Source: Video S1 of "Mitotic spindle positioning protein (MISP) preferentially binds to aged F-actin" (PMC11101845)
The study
MISP is found in the rootlets of epithelial microvilli, where the pointed ends of the core actin filaments lie. The authors use purified proteins and TIRF microscopy to study how MISP interacts with actin filaments. No cells are filmed.

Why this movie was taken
It goes with the assay on actively growing filaments. Actin (500 nM, rabbit skeletal muscle, 20% rhodamine-labelled, 1% biotinylated; magenta) polymerizes while tethered to a streptavidin-coated coverslip. The two ends of a filament are told apart by growth rate: the barbed end elongates fast, the pointed end does not. After about 6 min of polymerization, by the paper's general protocol, a low concentration (12.5 nM) of freely diffusing human EGFP-MISP (green), purified from insect cells, is flowed in. Single panel, two colours merged. The printed clock (min:sec) runs from 00:00 to 27:00; scale bar 3 µm.

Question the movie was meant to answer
Where, if anywhere, along a growing actin filament does MISP bind, and how long does it stay?

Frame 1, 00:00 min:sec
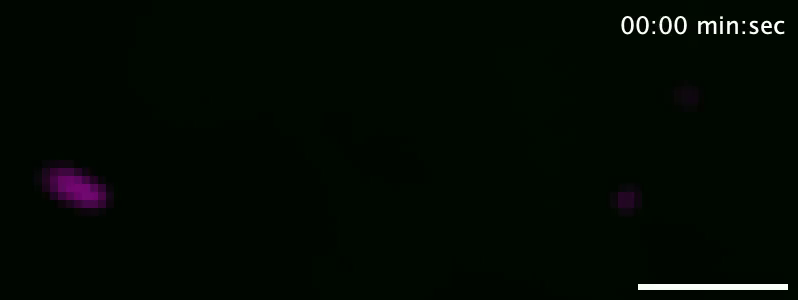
The system is a minimal reconstruction of actin assembly: ATP-actin monomers join filaments whose two ends behave differently. From known rate constants, 500 nM actin lies well above the critical concentration of the barbed end (about 0.1 µM) but near or just below that of the pointed end (about 0.6 µM). The barbed end should therefore add a few subunits per second, while the pointed end stays almost still. Sparse biotinylated subunits hold the filament to streptavidin within the TIRF field, so the original segment can serve as a fixed reference for polarity. The experiment then asks whether EGFP-MISP, which in microvilli sits in the rootlets near the pointed ends, can choose a site on a single filament by itself, without cellular partners such as membrane or other bundlers, and how long it remains there.

At time zero, polymerization is at an early stage. One actin filament, roughly a micrometre long, is tethered, and two fainter actin spots several micrometres away are probably very short filaments or small oligomers. One frame cannot show which end is barbed. No EGFP-MISP signal is detectable on any actin, as expected if MISP has not yet been flowed in, so this is the bare-actin baseline.

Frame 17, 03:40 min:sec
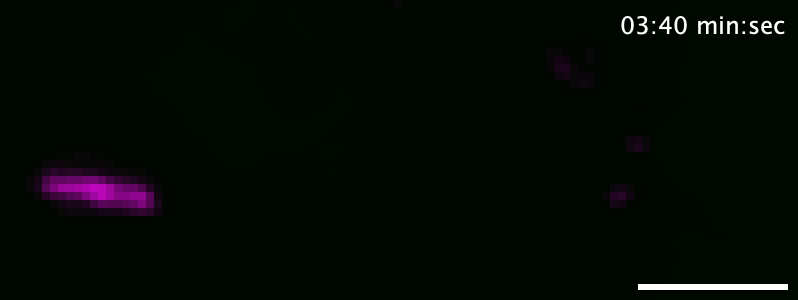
The filament is elongating almost entirely from one end, which reveals its polarity. The end facing the empty field advances while the opposite end keeps nearly the same position, and the filament grows from about 1.4 to 2.4 µm. At 2.7 nm per subunit this is roughly 1.5–2 subunits per second, somewhat below the ~4 per second predicted from published constants. Rhodamine labelling or a lower active-actin concentration could explain the difference. The advancing end is therefore very probably barbed and the static end pointed. In other TIRF work the pointed end of growing actin also spends most of its time in a non-elongating state (PMC4375888).

The filament also swings, tilting one way and then back over the first minutes, so it is probably held by only one or a few biotin–streptavidin links and otherwise moves thermally.

One faint actin spot vanishes and returns at the same place, at 00:00–00:40, 01:40 and 03:40, so it is probably an oligomer or very short filament loosely held there and moving in and out of the TIRF field. Other faint spots appear once or at scattered places and look like passing oligomers. EGFP-MISP is still undetectable along the filament or at either end, so this growth is MISP-free as far as the signal shows.

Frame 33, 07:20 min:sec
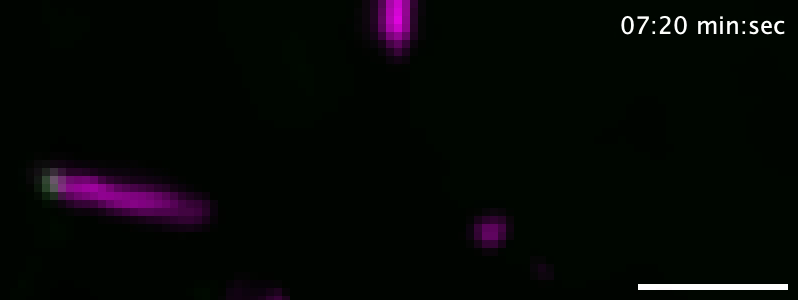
EGFP-MISP has reached the filament, and its first detectable signal sits at the pointed end. The protein is absent at 06:40, appears at 07:00 as one compact spot at the end that has stayed almost still, and is there with the same strength at 07:20, with none visible along the sides or at the growing tip. This fits the expected flow-in time, and diffuse actin fluorescence rises briefly at 06:20–06:40, probably as the solution is exchanged. The spot could mean that MISP recognizes the exposed pointed-end surface, but at TIRF resolution (roughly 250 nm, some 90 subunits) it could also be side binding to the older, probably ADP-rich actin there. Two successive sightings on one filament cannot exclude chance or show how long MISP stays.

The barbed end keeps elongating, taking the filament from about 2.4 to 3.4 µm, again near 1.7 subunits per second, so the polarity assignment holds. Its distal part bends and straightens, as expected if that part is weakly tethered. A second filament extends into view at a similar rate; its advancing, probably barbed, end also carries no detectable MISP.

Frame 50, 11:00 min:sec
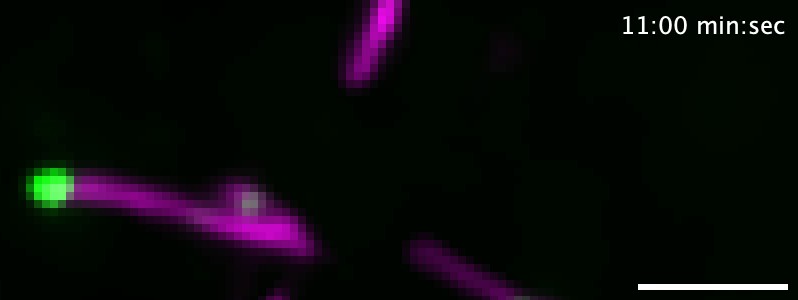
EGFP-MISP now occupies the pointed end strongly and steadily, so the earlier sightings were not chance. Its weak signal persists there to 08:40, jumps at least eightfold within 20 seconds by 09:00, then remains bright through 11:00, although the display is saturated and would hide later gains or losses. Such an abrupt rise suggests that several molecules, or a preformed MISP oligomer, arrived together, perhaps aided by MISP already bound. At 10:20 a neighbouring spot lies slightly inside the end, so side binding nearby remains possible.

Other contacts are weaker or briefer: a bright spot near the growing tip at 09:40 and 10:00 is gone by 10:20, and MISP touches the second filament only in single views at 08:00 and 10:00. Preference for the pointed end is therefore strong but not absolute. A further bright MISP spot appears on a new filament at 10:20, where that filament leaves the lower edge of the field, so its end cannot be identified.

A short filament lands against the growing tip at 07:40: about a micrometre of actin appears there in 20 seconds, far too fast for monomer addition. It carries faint MISP from the start, brighter by 08:00, and the MISP keeps its place while actin extends away from it. By 10:20 the two filaments overlap, and their combined actin signal brightens. MISP may be crosslinking them, but chance contact could look the same. Barbed-end growth continued at least until 09:40; the roughly 5.5 µm length now includes both filaments and cannot give a single growth rate.

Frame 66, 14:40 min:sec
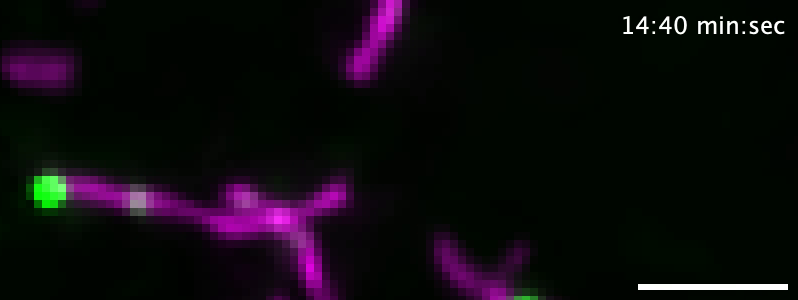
EGFP-MISP holds the pointed end without interruption, now more than seven minutes after it first appeared and over five since the bright accumulation. This means stable occupancy, although individual molecules could be exchanging within the spot.

MISP also binds the side: a weaker spot, absent at 12:00, appears by 12:20 about 1.8 µm inside the end and is still there at 14:40, so side contacts are not always brief. It does not follow the growing tip. The spot at the lower edge of the field also persists, more than four minutes after it appeared. On the second filament MISP is seen near the tip only at 13:00 and 14:20. That tip has swung but hardly advanced since about 10:00, so its growth has paused or is hidden from the TIRF field.

The overlapping filaments open into an X from 12:40, with brighter actin where they cross. This weakens the earlier crosslinking idea: they are not tightly bundled along their length, although MISP could still link them locally. The shorter filament keeps weak MISP at its static end, probably its pointed end, and another patch beside the crossing, while both distal arms lengthen. If the upper arm belongs to the original filament, it is now about 6 µm long, near 2 subunits per second since 07:20. MISP at the pointed end therefore does not visibly block barbed-end growth.

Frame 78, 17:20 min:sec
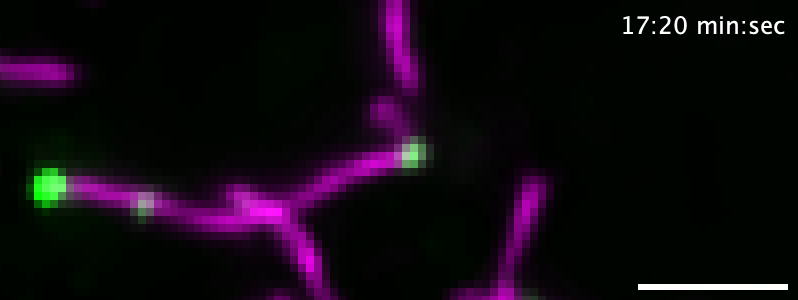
EGFP-MISP stays locked at the pointed end while barbed ends keep growing. The bright pointed-end spot has now lasted ten minutes since the first sighting, and the weaker side spot has kept its place for five. The shorter filament's static end still carries MISP, faint and flickering, nearly ten minutes after that filament landed, while the patch beside the crossing is no longer clear. Some sites therefore retain MISP far longer than others, perhaps because more molecules are clustered there.

The upper arm gains roughly 2.5 µm, faster than before. About a micrometre of this appears within 20 seconds at 16:20, too fast for monomer addition, so actin returning to the TIRF field or overlap with another filament must account for part of it. A neighbouring filament's tip also advances without MISP.

From 16:20 the arm's distal part kinks and swings. At 17:00 a bright MISP spot appears just beside it, and at 17:20 the arm bends at that spot, with fainter actin continuing beyond toward the second filament. This may be side binding at a kink, MISP on the pointed end of a short filament touching the arm, or MISP stuck to the coverslip. Two views cannot decide, but it is not clearly barbed-end binding.

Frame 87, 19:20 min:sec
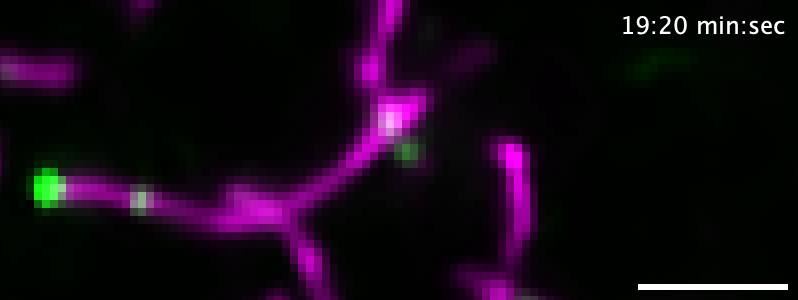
EGFP-MISP remains fixed at the pointed end, now twelve minutes after its first sighting, and the weaker side spot has lasted seven.

The MISP at the bend does not travel with the arm. By 17:40–18:00 the arm swings clear, yet the spot stays where it was with only faint actin under it, so kink binding is unlikely. It may be stuck to the coverslip, or it may hold the end of a short filament that crosses the arm, since actin beside it brightens as if filaments overlap. The spot halves by 19:00. Its staying put alone cannot separate binding from sticking, whereas the pointed-end spot's long, unbroken contact with its filament favours real binding there.

A new MISP spot appears on the arm by 19:00, brighter at 19:20 and about 0.8 µm from the first, where brighter actin suggests overlapping or folded filaments. MISP may have come from solution or from the dimming spot, and two views cannot show whether it will stay.

The arm meets the second filament, the one that came in from above, by 17:40. That filament swings away at 18:40 and is back against the arm at 19:00, so the contact is loose and no severing is needed to explain the gap. A neighbouring filament's tip still advances without MISP.

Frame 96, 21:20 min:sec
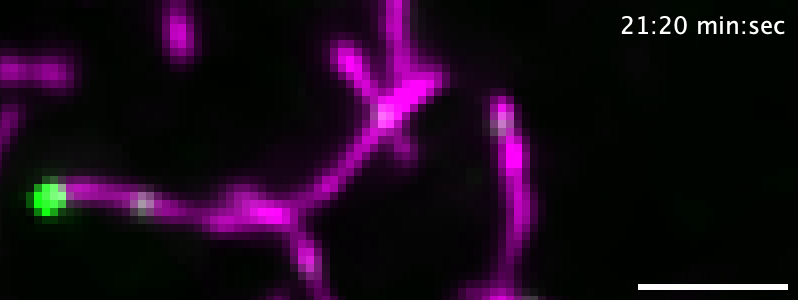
EGFP-MISP still marks the pointed end without a visible gap, now fourteen minutes after its first sighting, and the weaker side spot has lasted nine.

The newer MISP spot on the arm also persists for these two minutes, strongest at 20:00–20:20 and dimmer at the end. Around it, actin opens into several arms from 20:20, so filaments cross there rather than one filament simply folding. MISP may link them, but a chance crossing could look the same. A faint spot lower on the arm at 20:20 lasts a single view.

The spot that stayed behind at the old bend fades by 20:00, and a short, faint actin stub now reaches its position, roughly in line with a short arm on the other side of the crossing. Stub and arm are therefore probably one filament lying across the main arm, and the MISP probably sat at its end for about three minutes, although sticking to the coverslip is not excluded. Which end that was is not yet clear.

The neighbouring filament's probable barbed end advances about 0.9 µm, near 2.7 subunits per second. MISP touches its side briefly at 19:40, then appears just behind the tip at 21:00–21:20, too recently to judge its stability.

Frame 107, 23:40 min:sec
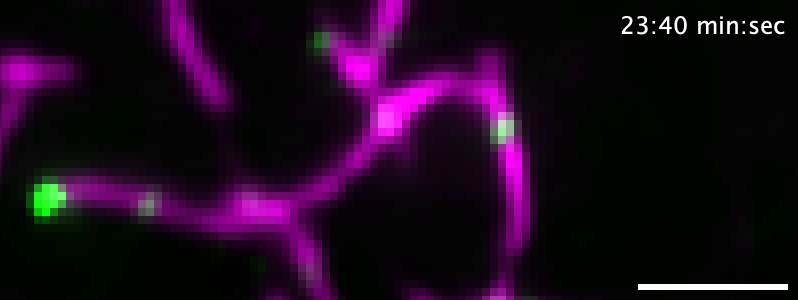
EGFP-MISP still caps the pointed end, over sixteen minutes after its first sighting, and the weaker side spot has lasted eleven. Barbed ends keep growing meanwhile: a filament entering from above advances about 1.2 µm, near 3 subunits per second, with no MISP at its tip.

The neighbouring filament settles my question about MISP just behind its tip. That signal vanishes by 21:40, and a bright spot at 23:40 lies near the same place, now roughly 1.5 µm behind the advanced tip. This is side binding by separate arrivals, not barbed-end tracking. The main arm reaches this filament by 22:40, so a nearby overlap could have favoured the later binding.

MISP also lasts at other side or crossing sites. It stays at the arm's crossing, weak but present in every view, now more than four minutes after it appeared, and a faint spot on the lower arm, seen since 21:00, persists too. The filaments at the crossing remain in contact, so nothing here tests whether MISP links them.

At 23:20 MISP returns for one view to the tip of the short stub, within about 0.1 µm of where the earlier bright spot sat. Repeated arrival at this unmoving end makes simple sticking to the coverslip less likely and suggests that the end itself attracts MISP. A faint spot at the outer end of the short arm opposite is seen only at 23:40.

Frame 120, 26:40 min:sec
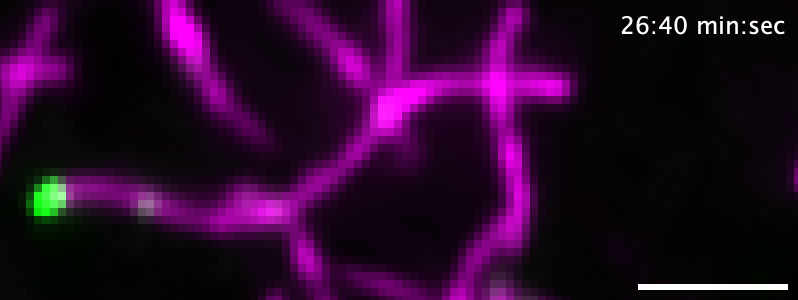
EGFP-MISP's behaviour now separates by site. It still holds the original filament's pointed end, over nineteen minutes after its first sighting, while side contacts range from fleeting to long. The bright spot on the neighbouring filament and the faint one on the short arm are both gone by 24:00. A spot near where the main arm crosses the neighbour, at 24:40, vanishes by the next view, one on the filament from above fades between 25:00 and 25:40, and a flash at the older crossing at 25:40 falls back by 26:00. Other sites last: the side spot near the pointed end is weak but fourteen minutes old, the older crossing keeps MISP for about seven minutes until it is barely visible at 26:40, and the faint lower-arm spot stays about five, gone by 26:20. Why some side sites last is unknown.

Barbed ends keep growing without stable MISP. The main arm's tip passes over the neighbouring filament and gains about 0.75 µm from 24:40, near 2.3 subunits per second, so neither crossing nor contact stops it or retains MISP there.

The short arm's outer end lengthens outward by at least 1 µm, near 3 subunits per second, like other barbed ends, while the stub on the other side of the crossing stays put. If they are one filament, the stub is its pointed end, and the MISP that sat there from 17:00 and returned at 23:20 was probably at a second pointed end. Actin settling into the TIRF field could also lengthen the arm, so this polarity is only probable.

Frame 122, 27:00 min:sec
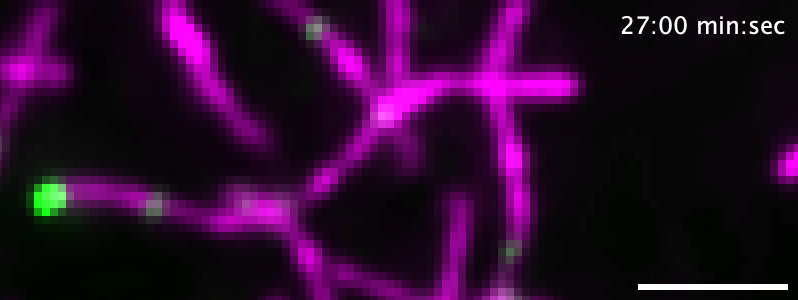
EGFP-MISP ends the movie still holding the original filament's pointed end, twenty minutes after its first sighting, while that filament's probable barbed end stays MISP-free and advances slightly. The weak side spot, now over fourteen minutes old, also persists, and faint MISP remains at the shorter filament's static end and at the older crossing. Stable occupancy is therefore strongest at the pointed end, though resolution still allows binding to the adjacent side, and exchange within the spot remains untested.

A filament from below that lay against the neighbouring filament at 26:40 swings away within 20 seconds, leaving a free end with no detectable MISP. About two micrometres of it had come into view within a single interval, so it moved into the TIRF field rather than growing there. The free end may be barbed, or an unoccupied pointed end.

The neighbouring filament is again seen along its earlier path, so it did not break; MISP now sits on its lower side and near where a faint signal lay before. Other weak spots appear on the short arm and at overlaps. These single sightings resemble the earlier brief contacts, but the movie ends before their lifetimes can be judged.

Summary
Actin filaments grow here by adding monomers almost only at the barbed end, so the static end marks the pointed end. From 00:00 to 03:40 one tethered filament, free of detectable EGFP-MISP, lengthens from about 1.4 to 2.4 µm, near 1.5–2 subunits per second. MISP first appears at 07:00 as a compact spot at its pointed end. That signal jumps at least eightfold between 08:40 and 09:00, then stays bright, and saturated in the display, to 27:00. MISP also contacts filament sides and crossings. A weak side spot, about 1.8–2.1 µm from the pointed end, lasts from 12:20 to the end; a crossing, the lower arm and a spot at the edge of the field also keep MISP for minutes; many other contacts are gone within one or two views. Growing tips move on without stably carrying MISP. As filaments elongate they meet, cross and swing apart, forming a loose network. No tight bundle clearly forms, and some filaments that touch swing apart again, so any crosslinking is unproven.

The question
On the filament of clear polarity, MISP binds mainly at the pointed end and stays at least 20 min, until recording stops. The frames at 07:00 (arrival), 09:00 (bright accumulation), and 11:00, 17:20, 23:40 and 27:00 (persistence) show this. Side binding is weaker and more variable, from a single view to over 14 min; no stable barbed-end binding is seen. The movie answers clearly for this filament, but only partly in general. Two other pointed ends are probable. The short filament that landed at 07:40 keeps weak, fluctuating MISP at its static end to the finish. The static stub of a crossing filament probably held bright MISP from 17:00 to about 19:40 and took it up again for one view at 23:20, though coverslip sticking is not excluded there. In the companion movie with immobilized MISP (Video S2), one filament is likewise held at its static end while the other end grows. Resolution cannot separate the terminal subunits from the adjacent side, and spot lifetime is not single-molecule residence time.

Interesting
1. MISP's signal rises abruptly between 08:40 and 09:00. An oligomer may have landed, or bound MISP may have recruited more. The jump is clear; the mechanism is a guess, and saturation hides what follows. Photobleaching-step counting and two-colour MISP could test it, and bleaching the spot would reveal exchange.

2. MISP concentrates at the end, although the neighbouring actin had also been polymerized for minutes and is probably ADP-rich: phosphate leaves filament subunits with a half-time of about 102 s (PMC3181223). Filament age alone therefore explains the preference poorly; end structure may matter. Confidence is moderate, mainly from one filament. MISP could be tested on uniformly ADP or ADP-BeFx filaments, and in competition with the pointed-end capper tropomodulin.

3. The barbed end grows while MISP occupies the pointed end, so MISP doesn't visibly block distant growth. Whether it caps the pointed end is unknown, because that end was nearly static already. Washing out free actin and comparing pointed-end shortening with and without MISP would test this.

